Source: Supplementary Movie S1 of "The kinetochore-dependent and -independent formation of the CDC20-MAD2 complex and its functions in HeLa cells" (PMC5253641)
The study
The authors examine when and where CDC20 and MAD2 interact during the cell cycle in human cells, and test whether the nuclear pore protein Tpr has a role, by depleting it with siRNA. Most of the work uses fixed HeLa cells; this movie uses living cells of another human line, RPE1 (retinal pigment epithelium).

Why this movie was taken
It is the control (label "Tpr control", not depleted of Tpr) for comparison with Tpr siRNA cells. The RPE1 cells carry a Venus tag knocked in to cyclin B1 (CCNB1-Venus), so green reports cyclin B1, a mitotic regulator. Left panel: cyclin B1-Venus, probably a maximum projection of a confocal z-stack. Right panel: DIC of the same field, used to judge cell cycle stage. Images were taken every 5 min; the printed clock (apparently h:min) runs from -01:15 to 01:00. The event defining time zero is not stated. No scale bar is visible in the frames shown.

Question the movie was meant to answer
In a control cell, how do the level and location of cyclin B1-Venus behave over time, relative to the cell cycle stages judged from DIC?

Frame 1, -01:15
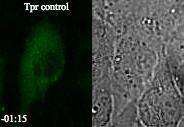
Cyclin B1 is the activating partner of CDK1, the kinase that drives a cell into mitosis. Human cells build it up through S phase and G2. Before mitosis it shuttles through the nucleus, but export keeps most of it in the cytoplasm; at mitotic entry the complex is activated and moves in. CDC20 then directs the APC/C to tag cyclin B1 for destruction, while MAD2, within the checkpoint complex, restrains CDC20 until the chromosomes are attached to the spindle. Because Venus is fused to the endogenous protein, its signal follows both the amount and the location of cyclin B1. Tpr, at the nuclear basket of the pore, is intact here, so this cell sets the normal timing against which depleted cells can be judged.

The central RPE1 cell is still in interphase, most likely G2. It is spread and elongated, with no mitotic rounding or condensed chromosomes evident in DIC, and it already holds moderate cyclin B1 throughout its cytoplasm. The protein is scarcer, at about half the cytoplasmic level, in an off-centre region that is probably the nucleus, though cytoplasm above and below would blur that contrast. Most neighbouring cells visible in DIC show almost no cyclin B1, which fits their being earlier in the cycle, probably G1 or early S; a cell only partly in view at the field edge shows a little.

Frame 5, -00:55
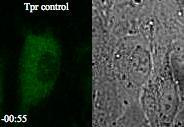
The RPE1 cell is still in G2, keeping cyclin B1 out of its nucleus while it goes on building up the cytoplasmic pool. The oval zone low in cyclin B1 is now sharper and lines up with a nuclear outline and internal structures in DIC, probably nucleoli, which supports the earlier guess that this is the nucleus. Persistent exclusion means that export still outpaces import, so the bulk nuclear entry that accompanies CDK1 activation has not begun, and DIC shows no convincing chromosome condensation.

Cytoplasmic cyclin B1 has brightened by about a sixth in 20 minutes, a small step at every frame, while the cell's outline has hardly changed in area and the empty background has not brightened. Continued synthesis in late G2, while APC/C is largely inactive, would explain this. Cell thickening could add some signal, although in a maximum projection cytoplasm does not simply stack.

Over the same period the cell progressively withdraws one tapered end and becomes shorter, without broadening overall. This could be early loosening of adhesions ahead of mitotic rounding, but ordinary RPE1 motility would look the same.

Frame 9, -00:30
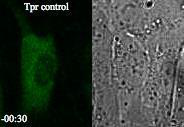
The RPE1 cell is still in G2, holding cyclin B1 in the cytoplasm while it remodels its shape. The nucleus stays at about half the cytoplasmic level, so export is still outpacing import 25 minutes on. A faint signal now sits in the middle of the nucleus inside a darker rim. It could be cyclin B1 passing through, but cytoplasm above the nucleus is just as likely, and bulk import should fill the nucleus more evenly. Cytoplasmic cyclin B1 has risen further, to about a third above its level at the start, while the projected area of the cell has stayed nearly constant. That favours continued accumulation, although a change in thickness could account for part of it.

The cell has put out, or drawn out, a thin cyclin B1-containing process from one corner, and its edge there has become concave. An edge bowed inward between two corners suggests actomyosin tension between anchored adhesions. This weakens my earlier idea that the shortening was the start of mitotic rounding; ordinary motility fits better, especially as the neighbours are shifting too. DIC shows nuclear detail but no convincing chromosome condensation.

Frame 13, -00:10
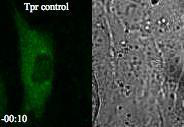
The RPE1 cell is still keeping bulk cyclin B1 out of its nucleus, but it may now be concentrating some at its centrosomes. A small bright focus lies against one end of the nucleus, where a vaguer patch was briefly visible at -00:20, and a second, slightly weaker one lies near the opposite end. In other human cells, cyclin B1-CDK1 is activated on centrosomes before a large fraction enters the nucleus (PMC7265330); two foci flanking the nucleus would fit separated centrosomes. Without a centrosome marker this remains a guess, and uneven perinuclear cytoplasm could look similar.

The nucleus still holds about half the cytoplasmic level, as it has from the start, so the faint central patch seen earlier was more likely overlying cytoplasm than the start of import. The cytoplasmic level is still edging up. The cell is still spread, and its process has broadened at the base as the concave edge straightened, so it is remodelling rather than rounding. DIC shows no convincing condensation. A neighbour that slid partly into view at the field edge holds about as much cyclin B1 as this cell, so it too is probably in G2.

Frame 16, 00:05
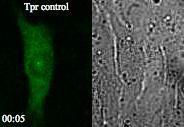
The RPE1 cell has abruptly lost its nuclear exclusion of cyclin B1, probably crossing from G2/prophase into early mitosis. The nucleus had become rounder at -00:05 and 00:00 but was still clearly depleted; by 00:05 cyclin B1 spreads almost evenly across it, with only a faint dim remnant. In other human cells, CDK1 activation reverses the balance of import and export, then the nuclear envelope breaks down minutes later. Nuclear signal matching but not exceeding the cytoplasm could mean import caught midway or mixing after breakdown, which 5-minute sampling and this DIC cannot separate. Cytoplasm over the nucleus may contribute, but hardly explains so sudden a change.

A bright cyclin B1 focus was pressed against the flank of the nucleus at 00:00, before exclusion was lost, and a similarly bright one now lies over the former dark zone. They are probably the same kind of structure, a centrosome or young spindle pole shifting around the nucleus, which strengthens the earlier centrosome guess, although only one focus is clear in each frame. The cell is narrower with more prominent DIC edges, consistent with early thickening for mitosis, but it remains elongated and condensed chromosomes are not resolved.

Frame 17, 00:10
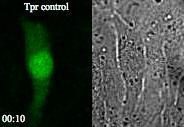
The RPE1 cell has driven cyclin B1 into its nucleus. The protein now fills a compact oval where the dark nucleus lay, at more than twice the cytoplasmic level, while both cytoplasmic arms have dimmed by about a quarter and the cell's total has hardly changed. Opposite changes within 5 minutes point to redistribution of an existing pool rather than new synthesis. In other human cells, active cyclin B1-CDK1 promotes its own rapid import, bringing the kinase to chromatin and lamins; in HeLa cells the half-time of entry is about 4 minutes (PMC13434721).

So sharply bounded a gradient is most easily held by a barrier, so the nuclear envelope is probably still largely intact and the cell is in prophase. Binding to chromatin could hold some of it too. The even signal at 00:05 was therefore most likely import caught midway, not mixing after breakdown. Thickening around the nucleus may add some signal, but would not readily explain the well-defined oval or the dimmer arms.

The centrosome-like focus no longer stands out, perhaps masked by nuclear signal. The cell has narrowed but remains elongated, so import precedes full rounding; DIC does not resolve condensed chromosomes.

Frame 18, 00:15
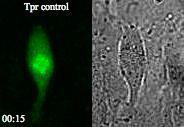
The RPE1 cell has probably just broken down its nuclear envelope and entered prometaphase. At 00:10 cyclin B1 filled a well-defined oval; now that boundary has blurred, the surrounding cytoplasm is brighter, and the strongest signal has shrunk to an irregular central patch. Leakage of the nuclear pool through a failing envelope would explain this, with the retained fraction probably bound to the forming spindle, its poles or chromosomes, where cyclin B1 is found in other human cells. A partly permeable envelope is still possible, and thickening of the cell could add to the cytoplasmic signal. Nothing suggests destruction of cyclin B1 yet, as expected while MAD2 still restrains CDC20.

The cell is also rounding in earnest: its broad upper end has pulled in, the body has become a teardrop with strong DIC edges on both flanks, and the lower arm has thinned to a tail, probably still anchored like a retraction fibre. DIC shows coarse texture inside the body but does not resolve chromosomes.

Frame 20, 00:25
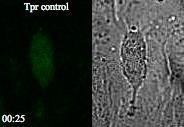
The RPE1 cell has passed from metaphase into probable anaphase and has begun destroying its cyclin B1 in bulk. At 00:20 the protein was still abundant, and its brightest fraction formed a band across the cell. DIC shows a thin dark line at the same place, so this is probably the metaphase plate, with cyclin B1 on the chromosomes and on the spindle to either side. By 00:25 the line is gone, two fainter dark bands lie well apart along the long axis, probably the separating chromosomes, and the cell has lost about four fifths of its cyclin B1. Unlike the shift at 00:10, no compartment gained what another lost, so this is loss rather than redistribution. It is too sudden for gradual bleaching, and a focus change would not easily explain so large a drop in a projection.

In other human cells, attachment of the last kinetochores silences MAD2-dependent inhibition, freeing CDC20 to activate APC/C, which sends cyclin B1 to the proteasome. It disappears first from chromosomes and spindle, then from the cytoplasm (PMC11445581), which fits the loss of the central enrichment here. Falling CDK1 activity then permits mitotic exit. Loss within about 10 minutes of probable envelope breakdown implies a brief checkpoint delay.

The cell stays elongated and tethered by a thinner tail, and no furrow is visible.

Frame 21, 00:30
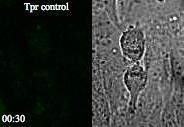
The RPE1 cell has almost finished destroying its cyclin B1 and has divided, reaching late anaphase or telophase with cytokinesis well advanced. Cyclin B1 fell sharply before any furrow was visible, and is now near background. The neighbour at the field edge still carries it, which argues against bleaching or lost focus and for APC/C-driven proteolysis in this cell alone.

DIC shows two rounded daughters joined by a narrow neck, so most furrowing occurred within 5 minutes. In other human cells, falling CDK1 activity lets the central spindle assemble and direct RhoA to build the actomyosin ring at the equator. A dark band in each daughter, on either side of the neck, is probably its separated chromosomes. A weak cyclin B1 band near the lower one could be a residue, but is close to noise.

The lower daughter's tail has thickened, perhaps cytoplasm flowing back along its anchor as respreading begins. Whether the neck has been severed cannot be judged.

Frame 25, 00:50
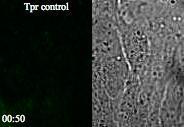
The two daughters are flattening back onto the substrate and moving into early G1, with cyclin B1 still close to background. They do so gradually and not in step: their bright rounded DIC edges faded between 00:30 and 00:45, the lower daughter lengthening and losing contrast first, along the line of the old tail, while the upper one was still rounded above a visible neck at 00:40. Falling CDK1 activity probably allows this by letting adhesions rebuild and cortical tension relax. In other cells, daughters respread along retraction fibres left by the mother (PMC7614879), and the tail may have given the lower one such a start.

Cyclin B1 does not recover, and the weak band near the lower daughter's chromosomes is gone, so it was a residue or noise. A faint speck remains near that daughter's far end, where the tail had been, without growing; it could be a residue or autofluorescence. The neighbour at the field edge keeps its signal, so detection has not failed. In other human cells, CDH1 replaces CDC20 on the APC/C at exit and keeps destroying new cyclin B1 through G1, while its transcription is low.

The dark chromosome bands had also disappeared by 00:35, consistent with decondensation and nuclear reassembly, though thinner cells give less DIC contrast. The daughters' boundary is now hard to trace, so abscission remains unresolved.

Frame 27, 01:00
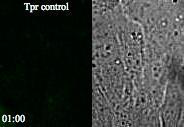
The two daughters are still settling into early G1, flattening further while cyclin B1 stays close to background. The bright DIC edge that bounded one flank of the upper daughter at 00:50 breaks up and fades by 01:00, and its outline now runs almost unbroken toward its sister. This makes the former neck harder to place, so abscission stays unresolved; in other human cells it often comes an hour or more after furrowing.

The faint speck near the lower daughter's far end is still there at 00:55 and 01:00, no brighter than at 00:45. A spot that neither grows nor spreads is not resynthesis; a small residue or autofluorescent debris is more likely. The neighbour retains signal, though less of it is now in view.

With Tpr intact, cyclin B1 built up slowly in the G2 cytoplasm, moved into the nucleus within about 10 minutes, dispersed at probable envelope breakdown, was largely destroyed 10-15 minutes later as the chromosomes probably separated, and then stayed low for 30 minutes. That persistence fits continued APC/C activity, probably with CDH1, and low synthesis, although this movie cannot separate the two.

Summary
CDK1 needs cyclin B1 to drive mitosis, so the cell controls both where cyclin B1 is and how long it lasts. In this Tpr-intact RPE1 cell, the protein stayed mainly cytoplasmic from -01:15 to 00:00, as expected in G2 when nuclear export exceeds import, while its level rose by roughly half. A focus beside the nucleus at -00:10, and again at 00:00, may mark a centrosome. Exclusion was lost by 00:05, and by 00:10 cyclin B1 was concentrated in the nucleus while the cytoplasm dimmed, indicating rapid import. It dispersed at 00:15, probably through nuclear envelope breakdown, as the cell rounded incompletely. At 00:20 cyclin B1 was still abundant and brightest in a band across the cell, probably on the metaphase plate and spindle. By 00:25 about four fifths had gone as the chromosomes probably separated, and it was near background at 00:30, when DIC showed two daughters joined by a narrow neck. From other work, checkpoint silencing frees CDC20 to activate the APC/C, which targets cyclin B1 for proteolysis; neither step is visible here. The daughters then flattened, one ahead of the other, keeping cyclin B1 low until 01:00.

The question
The movie answers this clearly for the order of events, and fairly well for stages. The cell accumulates cyclin B1 in the cytoplasm in interphase (-01:15 to 00:00), imports it around prophase (00:05 to 00:10), disperses it at probable envelope breakdown (00:15), destroys most of it between probable metaphase (00:20) and probable anaphase (00:25), before a furrow is visible, and keeps it low through division and respreading (00:30 to 01:00). DIC clearly supports rounding and cytokinesis and shows a probable metaphase plate and separating chromosome bands, but it does not resolve envelope breakdown or the moment of anaphase onset. The G2 rise is steady and happens at nearly constant cell area; rounding later changed the cell's area greatly but its total signal little, so shape alone is an unlikely cause, though thickness was not measured. This is one cell sampled about every 5 minutes, and it cannot show Tpr's role without the depleted comparison.

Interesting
First, cyclin B1 formed foci beside the nucleus at -00:10 and 00:00, before bulk import. This could be early centrosomal loading of cyclin B1-CDK1, which is activated on centrosomes in other human cells (PMC7265330). Confidence is moderate, as uneven cytoplasm could mimic it. A centrin marker and a CDK1 activity sensor, imaged every minute, would test it.

Second, the cell imported cyclin B1 while still elongated, and entered division with a tail along the later division axis; the daughter on the tail side flattened first. Retained adhesions are thought to orient the spindle and guide respreading in other cells (PMC7614879). Elongation is certain, guidance here speculative. Micropatterned substrates or laser cutting of the tail, with labelled tubulin, would test it.

Third, cyclin B1 fell only about 10 minutes after probable envelope breakdown, with a probable metaphase plate in between, suggesting a brief checkpoint delay. Confidence is moderate to low, given one cell, coarse sampling and an inferred breakdown. Labelled histone and nuclear envelope, kinetochore MAD2 imaging and MPS1 inhibition across many cells would show whether the checkpoint sets this interval.

